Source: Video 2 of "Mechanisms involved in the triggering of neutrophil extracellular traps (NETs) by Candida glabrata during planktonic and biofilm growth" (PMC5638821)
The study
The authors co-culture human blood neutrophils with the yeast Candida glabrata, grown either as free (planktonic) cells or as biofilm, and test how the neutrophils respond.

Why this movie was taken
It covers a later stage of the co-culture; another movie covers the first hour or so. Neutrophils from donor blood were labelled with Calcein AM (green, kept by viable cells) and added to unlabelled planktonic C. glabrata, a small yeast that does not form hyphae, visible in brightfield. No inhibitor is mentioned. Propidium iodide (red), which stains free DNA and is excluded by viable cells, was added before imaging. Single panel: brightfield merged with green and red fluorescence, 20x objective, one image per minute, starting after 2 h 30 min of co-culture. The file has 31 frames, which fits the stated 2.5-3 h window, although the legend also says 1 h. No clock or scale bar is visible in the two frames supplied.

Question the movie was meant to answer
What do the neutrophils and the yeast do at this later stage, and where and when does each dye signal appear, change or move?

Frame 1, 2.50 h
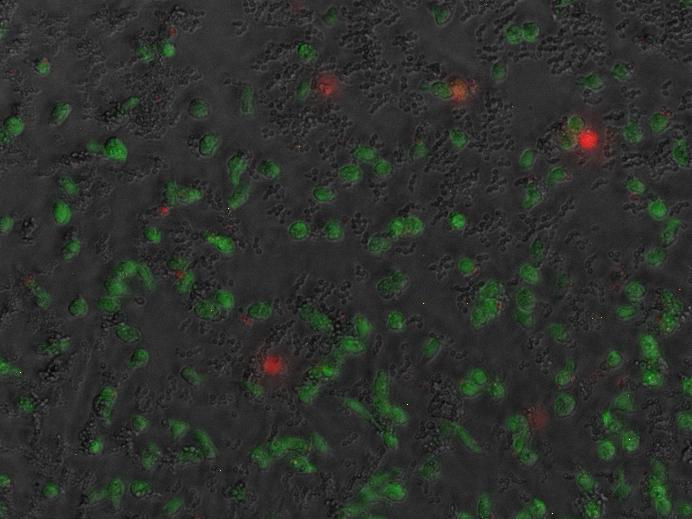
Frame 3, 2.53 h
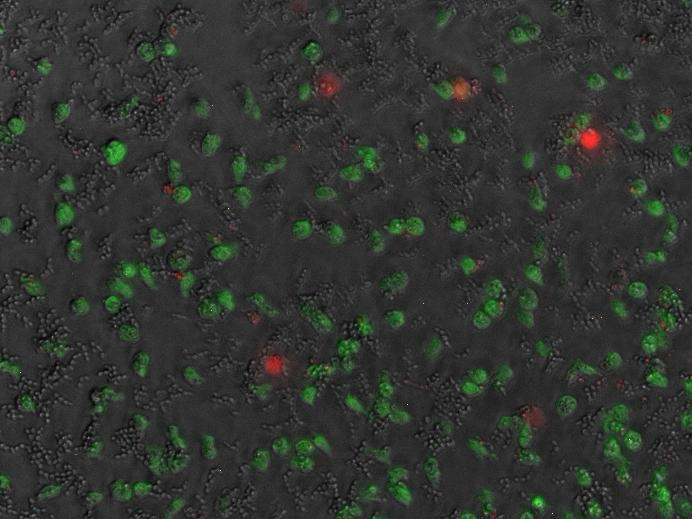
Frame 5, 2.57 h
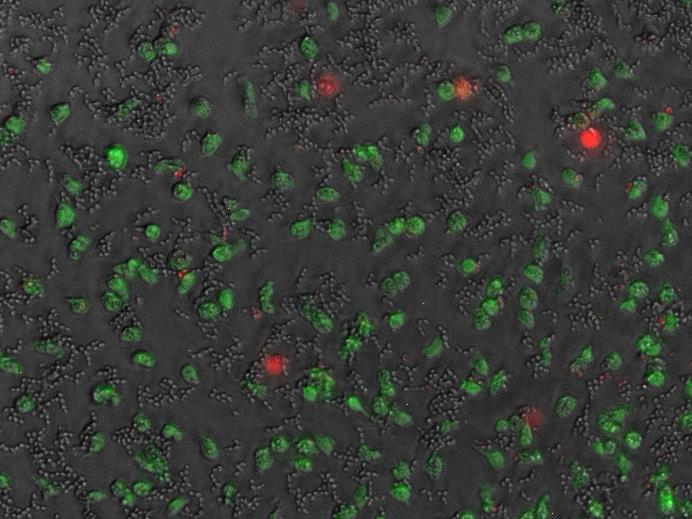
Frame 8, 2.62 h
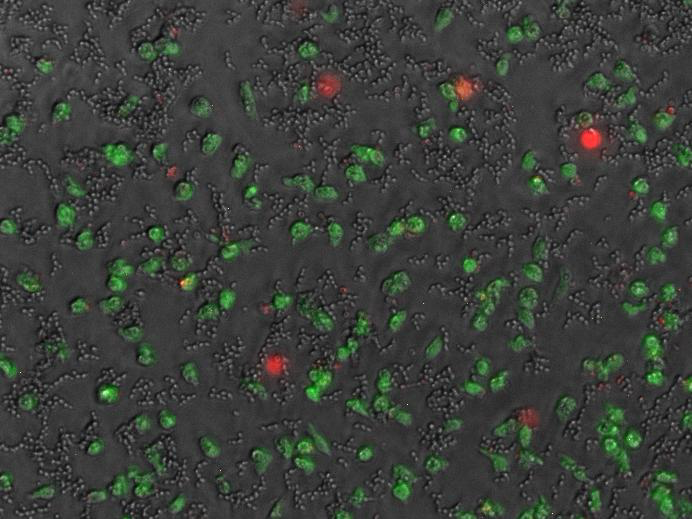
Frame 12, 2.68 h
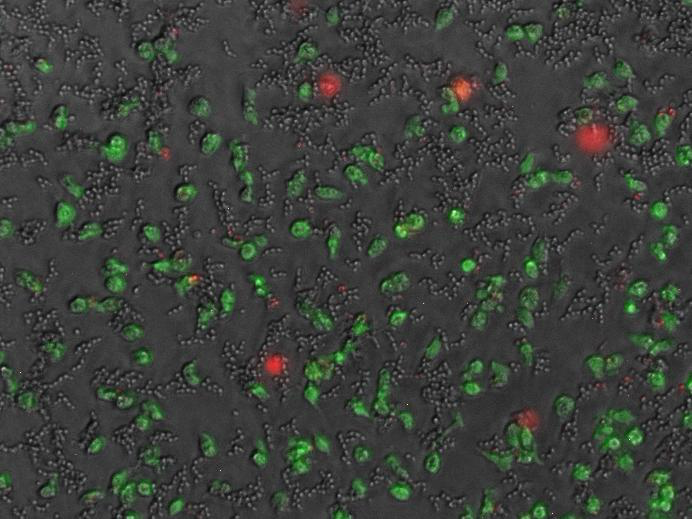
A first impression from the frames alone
One living neutrophil tows the same stained yeast group for half an hour without visibly engulfing it. Seen: a propidium iodide-positive yeast group stays with a calcein-positive neutrophil over about nine cell diameters, through repeated rounding, stretching and changes of course, and past other neutrophils without a clear handover. Known: bound yeast is usually ingested in minutes. Inference: a durable surface link, perhaps extracellular DNA, a retraction fibre or a uropod attachment, holds prey that is not internalised. If common, neutrophils would spread dead or DNA-coated yeast through the culture.

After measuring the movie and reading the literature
Neutrophil drags a stained yeast clump behind it
In one recording, one clump of DNA-dye-stained yeast outside a living neutrophil travels with it for half an hour, and it is the clump the authors themselves marked with an arrow and described as tethered.

What cannot be tested comes first: this is one recording, there is no independent repeat, and nothing here identifies the attachment.

Within it, one living neutrophil appears to haul one small group of propidium iodide-stained yeast for the half hour. The group was followed in 31 of 31 frames, moving 157 px net on a 230 px path, about ten neutrophil diameters; a separate whole-field tracker gave 156.5 px. In frames 3-28 the carrier's centre kept 19.7 +/- 2.9 px from it, with displacement correlation 0.60 per minute and 0.88 over five minutes. Of 129 other linked neutrophils, none stayed near it. A dead cell and a lone stained yeast stayed nearly still, so drift does not explain it. The group never overlaps the calcein-filled body in projection.

Several measurements are weaker or went the other way. The carrier was chosen by hand. Edge distance did not separate the group from random points. The group did not lag behind the cell. Contacts near frames 23 and 25-26 leave a small chance of a handover. Only 1 of 15 long red tracks travelled this way. The second arrowed group moved 94 px, but its nearest cell changes, so it is not a clean second case. Nothing here shows that towing is common or spreads yeast.

A lasting external attachment is a fair inference. That the yeast was never ingested is not shown, since the group is already outside and stained in the first frame. No tether is resolved.

The source paper already reports this. It says stained groups appeared to be extruded, stayed attached by a tether and moved with migrating neutrophils, likens this to 'dumping', and proposes NET encasement. Video 3 is this recording without brightfield, and its lower arrow marks this group. Figure 5c shows a different, encased clump with one fibre; Supplementary Figure 5 is a still of what looks like the same field. Figures 2 and 4 do not show towing.

Videos 1 and 4 contain no red signal in any frame, and their legends mention no propidium iodide, so they neither repeat nor refute it.

The nearest other paper opened shows neutrophils passing ingested spores to macrophages through tethered contact; the cited dumping paper was not reachable. All that is left as new is the measured track of one group, so this should score low.

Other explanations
1. Never ingested, bound at the surface or trailing end (the reader's reading): about 30%. For: outside in every frame. Against: nothing separates it from earlier extrusion; the paper reports active phagocytosis before this stage.
2. NET or DNA debris from a dead cell, with yeast stuck in it, picked up by the neutrophil: about 12%. For: a stained dead cell lies about 50 px from the start; the authors call the stain diffuse. Against: no linking strand seen.
(The authors' reading and rivals 1-2 are alternative origins.)
3. Successive carriers: about 8%. For: contacts at frames 23 and 25-26; the second arrowed group has ambiguous carriers. Against: here the neighbours are accounted for on both sides.
4. Inside a calcein-free phagosome: below 5%. For: widefield only. Against: outside the cell outline through many shape changes.
5. Drift or chance neighbour: below 1%.

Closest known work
PMC5638821 (source; opened, passages and figures): the same arrowed group and tethered co-migration. Left as new: only the measured track of 1 group.
Ref 50 on neutrophil 'dumping' of C. glabrata: not found in the open search; known only through the source text, so whether it shows towing is unchecked.
PMC6746390 (opened, passages): living zebrafish neutrophils hand ingested spores to macrophages through tethered contact; differs in having ingested cargo and a recipient cell.
PMC3430864 (abstract only): non-lytic expulsion of C. albicans from macrophages.
PMC6734394 (abstract only): title reports non-lytic exocytosis of Cryptococcus from neutrophils.
PMC8265655 (opened by keyword, no match).

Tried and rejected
Distance to the nearest green edge: uninformative in a crowded field (group median 7.2 px, random 9.4 px). Lag correlation: no delay of the group behind the cell, so no elastic pull is claimed. Search for a resolved tether in stretched Video 3 crops: none seen, limited by compression and one-minute sampling. Automatic whole-field tracking as a measure of how common towing is: 1 of 15 long tracks, but it missed the second arrowed group and includes specks, so it is not a true frequency. The second group as a clean repeat: rejected, since its nearest cell changes and separation runs from 10 to about 33 px.

